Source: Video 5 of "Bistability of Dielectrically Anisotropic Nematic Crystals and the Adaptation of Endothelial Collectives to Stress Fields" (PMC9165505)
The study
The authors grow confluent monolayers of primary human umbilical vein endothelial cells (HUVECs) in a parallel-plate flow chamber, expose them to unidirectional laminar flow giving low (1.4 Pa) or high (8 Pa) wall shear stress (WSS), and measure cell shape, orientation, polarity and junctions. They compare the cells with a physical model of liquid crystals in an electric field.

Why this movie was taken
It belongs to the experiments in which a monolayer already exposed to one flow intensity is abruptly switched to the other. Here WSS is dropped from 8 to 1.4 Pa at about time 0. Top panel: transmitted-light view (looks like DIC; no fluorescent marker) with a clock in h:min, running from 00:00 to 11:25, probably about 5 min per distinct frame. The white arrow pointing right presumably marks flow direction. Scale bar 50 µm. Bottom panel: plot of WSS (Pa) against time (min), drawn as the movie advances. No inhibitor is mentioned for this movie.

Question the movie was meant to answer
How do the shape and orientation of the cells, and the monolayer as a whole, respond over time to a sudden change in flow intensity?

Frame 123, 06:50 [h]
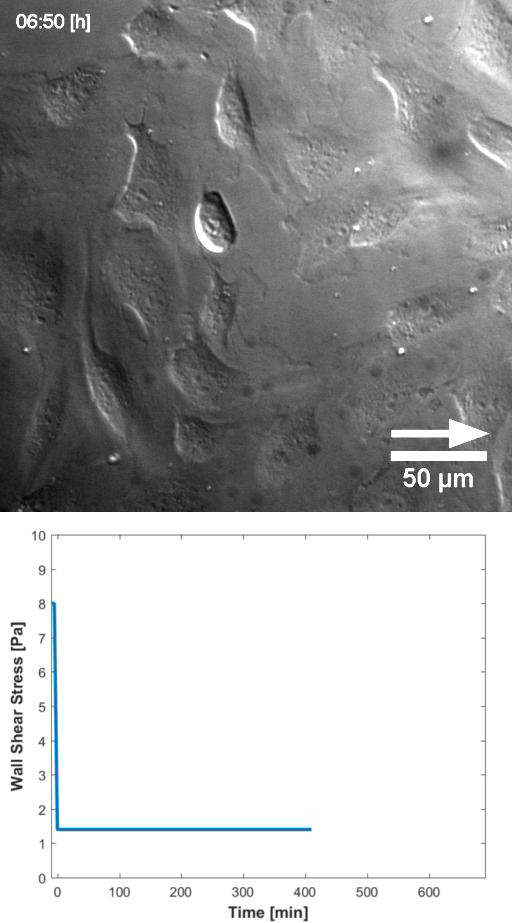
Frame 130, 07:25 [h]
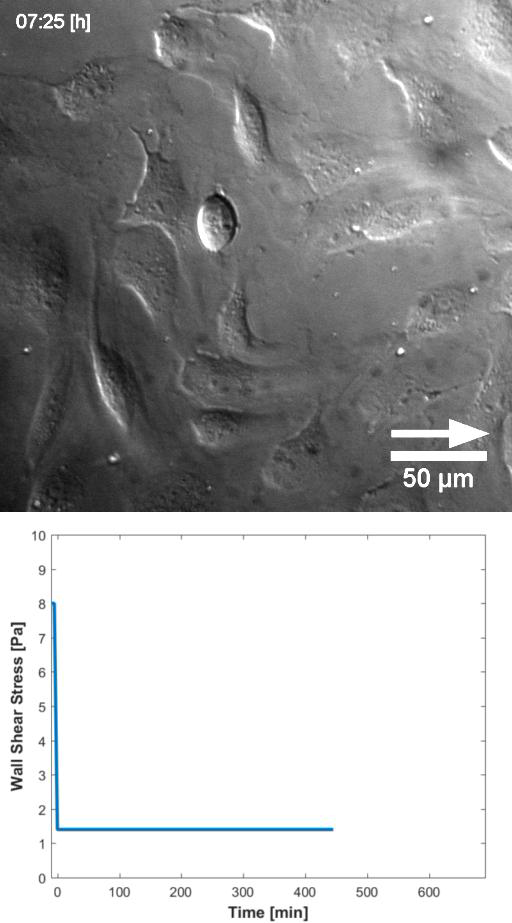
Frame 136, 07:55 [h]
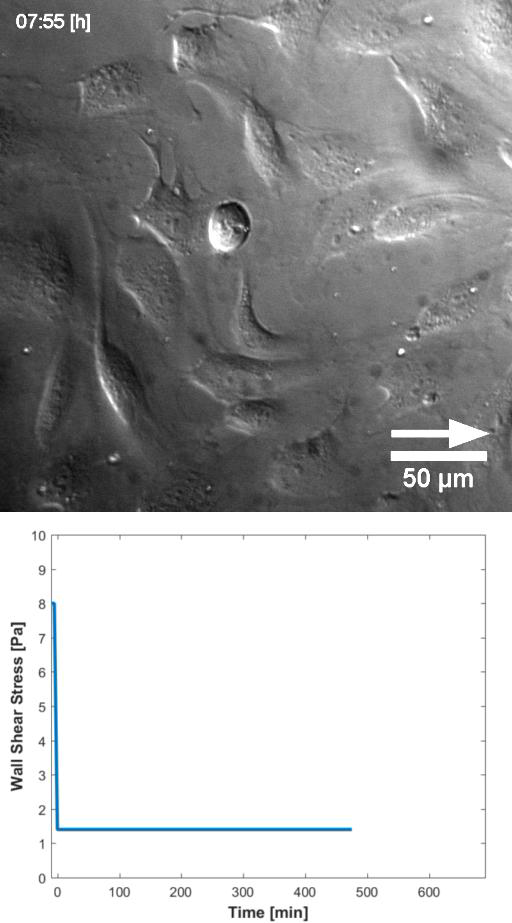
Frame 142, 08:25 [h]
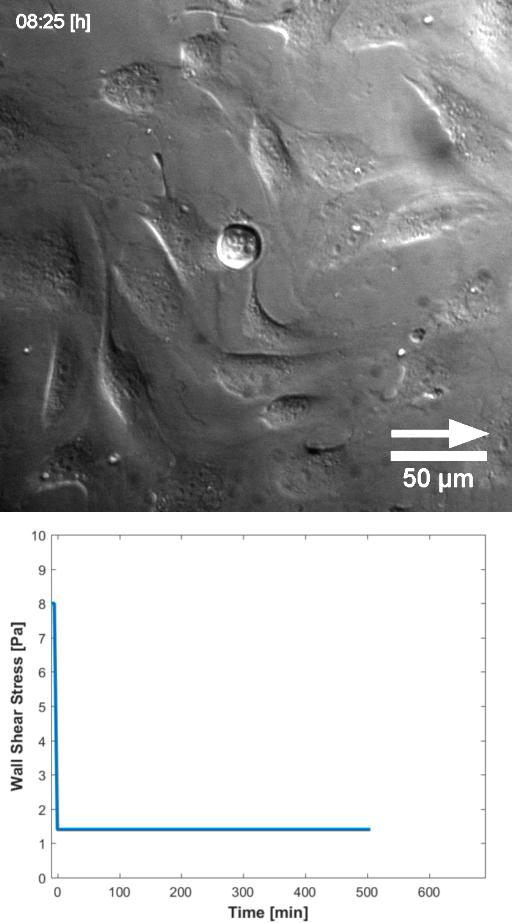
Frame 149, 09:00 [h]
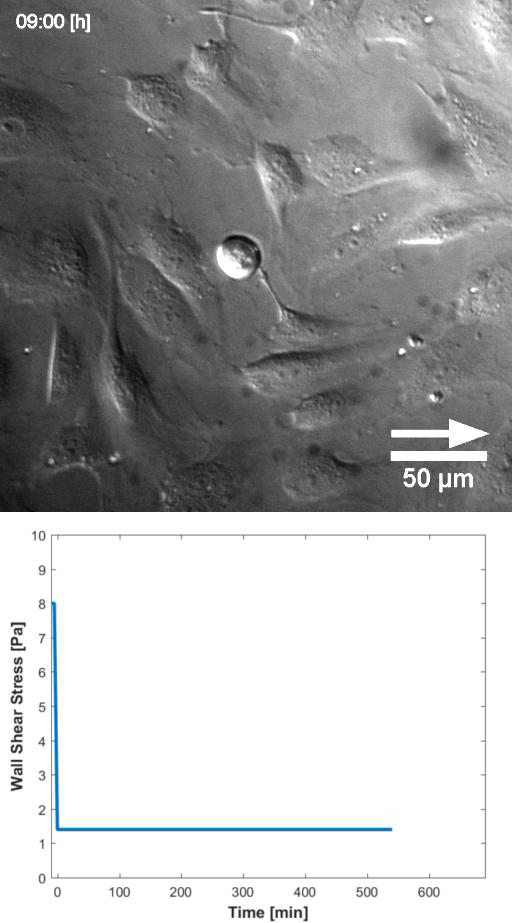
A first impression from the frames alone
The apparent turn toward flow may be partly cells wrapping around the smooth zone. Seen: from about 06:50-07:55 borders near the rounded cell form arcs, transverse on the upstream side, oblique at the lower upstream side and flow-wise below. From about 10:05 a smooth, roughly round zone is outlined, and the oblique granular cell and the long flow-wise border lie along its margin. The best flow-wise border and the coordinated oblique group are therefore also tangential to this zone. The cell above it does not fit well, since it first lies transverse or oblique. Known: elongated cells and nematics often align parallel to a free edge or inclusion. Inference: local boundary alignment or a nematic distortion could supply some of the shift read as a response to lower shear.

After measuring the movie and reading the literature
Cells turn toward flow, not around smooth zone
In one filmed field, after the flow is weakened, endothelial cells turn from crosswise toward the flow direction both near and far from one smooth patch, so the curved borders beside that patch explain at most a small local part of the turn.

Three tests the claim needs could not be done: tracked, blinded cell axes; a second field with a sharp drop; a constant-8 Pa control. The conclusion covers one field, and cause is inferred.

Endothelial cells lined up across a strong flow lose that arrangement when flow is weakened. The first reader wondered whether part of the turn was cells wrapping around a smooth patch beside a rounding cell. The patch and arcs exist: curved borders appear from about 06:50 and the rim is clear from about 09:35-10:10. The patch is probably a living neighbour's thin spread part (inference).

I measured border direction after correcting the DIC bias. In the last 90 minutes, borders 32-58 µm from the patch centre follow the circle weakly: 0.22 [0.06,0.32], with nothing detectable farther out. No distant centre scores as high then (best 0.18, against 0.23 beside the patch), although unrelated centres did earlier. The value depends on the chosen centre and includes the rim, and the 6 nearest hand-read cells show no tangential preference (p=0.65). So slight local guidance is possible, not established.

It does not explain the turn. Flow order rises in 20 of 28 blocks over 105 µm away, 19 of 21 at middle distance and 9 of 9 nearby. Excluding the 105 µm disc leaves +0.26 [0.16,0.37], against +0.28 for the whole field. Half-rise is 7.8-8.4 h nearby and 7.8-8.0 h far away, depending on the centre. Upstream and downstream borders, where the circle's tangent is crosswise, turned toward flow instead: -0.55 to +0.13 and -0.10 to +0.41. Hand-read axes, unblinded, end at 31° nearby (n=6) and 33° far away (n=9), from 75° in both.

Against this reading: 8 of 28 far blocks do not rise; the near ring changes more (+0.47); near cells were somewhat more turned at 04:30 (50±11° against 64±7°). That lead, if real, precedes the rounding and the patch outline.

In Video S6, the one other shear-drop movie, transverse order is lost across a wider field, with only a marginal tangential excess around bright objects (0.042±0.021 against -0.004±0.015).

The paper plots loss of perpendicular alignment for 6 h (n=136, Fig 4l), calls the state isotropic, and shows polarity and junction changes. It does not examine alignment around individual cells. Most of the texture turn here falls after its plotted range, in one field only.

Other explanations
(1) Wrapping supplies an appreciable part of the field-wide shift: about 5%. Excluding 110 px lowers the change only from 0.28 to 0.25, so roughly a tenth at most. For: larger near change. Against: sectors, timing, far blocks.
(2) Minor local wrapping of borders just outside the rim, in addition to the best explanation: about 55%. For: 0.22 [0.06,0.32], decay past 105 px, 99th percentile with the field's best centre beside the patch. Against: centre sensitivity, rim self-counting, no excess in 6 near cells.
(3) Tangential look is chance in an obliquely turning field: about 40%. For: cell shuffle p=0.65; unrelated centres scored as high or higher in frames 131-160. Against: in the last window no distant centre does (0.18 against 0.23). My first draft said distant centres scored higher late; that was wrong.
(4) DIC bias or drift: <5%; dirt is stable and the raw tensor rises too.
(5) A topological defect organises the zone: <10%; winding 0 beyond the rim late, unstable nearer.

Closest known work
PMC9165505 (opened, source): nearest. Same experiment and loss of perpendicular alignment; it does not test alignment around local objects or plot beyond 6 h. Left as new: only a hand-read mean of 28° (n=19, one field, unblinded) at 11:25 and weak late tangency at one patch; neither is established. PMC12518141 (opened by keyword passages): defects and strings in endothelial ordering under flow; no rounded-cell or obstacle alignment in the passages read. PMC8767198 (opened by keyword passages): model assumes cells tangential to an enclosing boundary; no flow. PMC8478414 (abstract only): radial alignment at circular boundaries, so tangential anchoring is not universal. PMC10112887 (abstract only): extrusion and defects in a model.

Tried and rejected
Uncorrected tensor: constant diagonal DIC bias, used only as a check. Absolute zero crossing: set by whitening, not used. First S6 test: NaN in random rings and possible halo; replaced. Winding number: unstable near the rim. Near-far lag: depends on the chosen centre. Texture shows no net rise before about 5.5 h although hand-read axes already fell, so it is insensitive early. Block bootstrap intervals are probably too narrow, because cells span several blocks. My earlier statement that distant centres scored higher late was withdrawn.

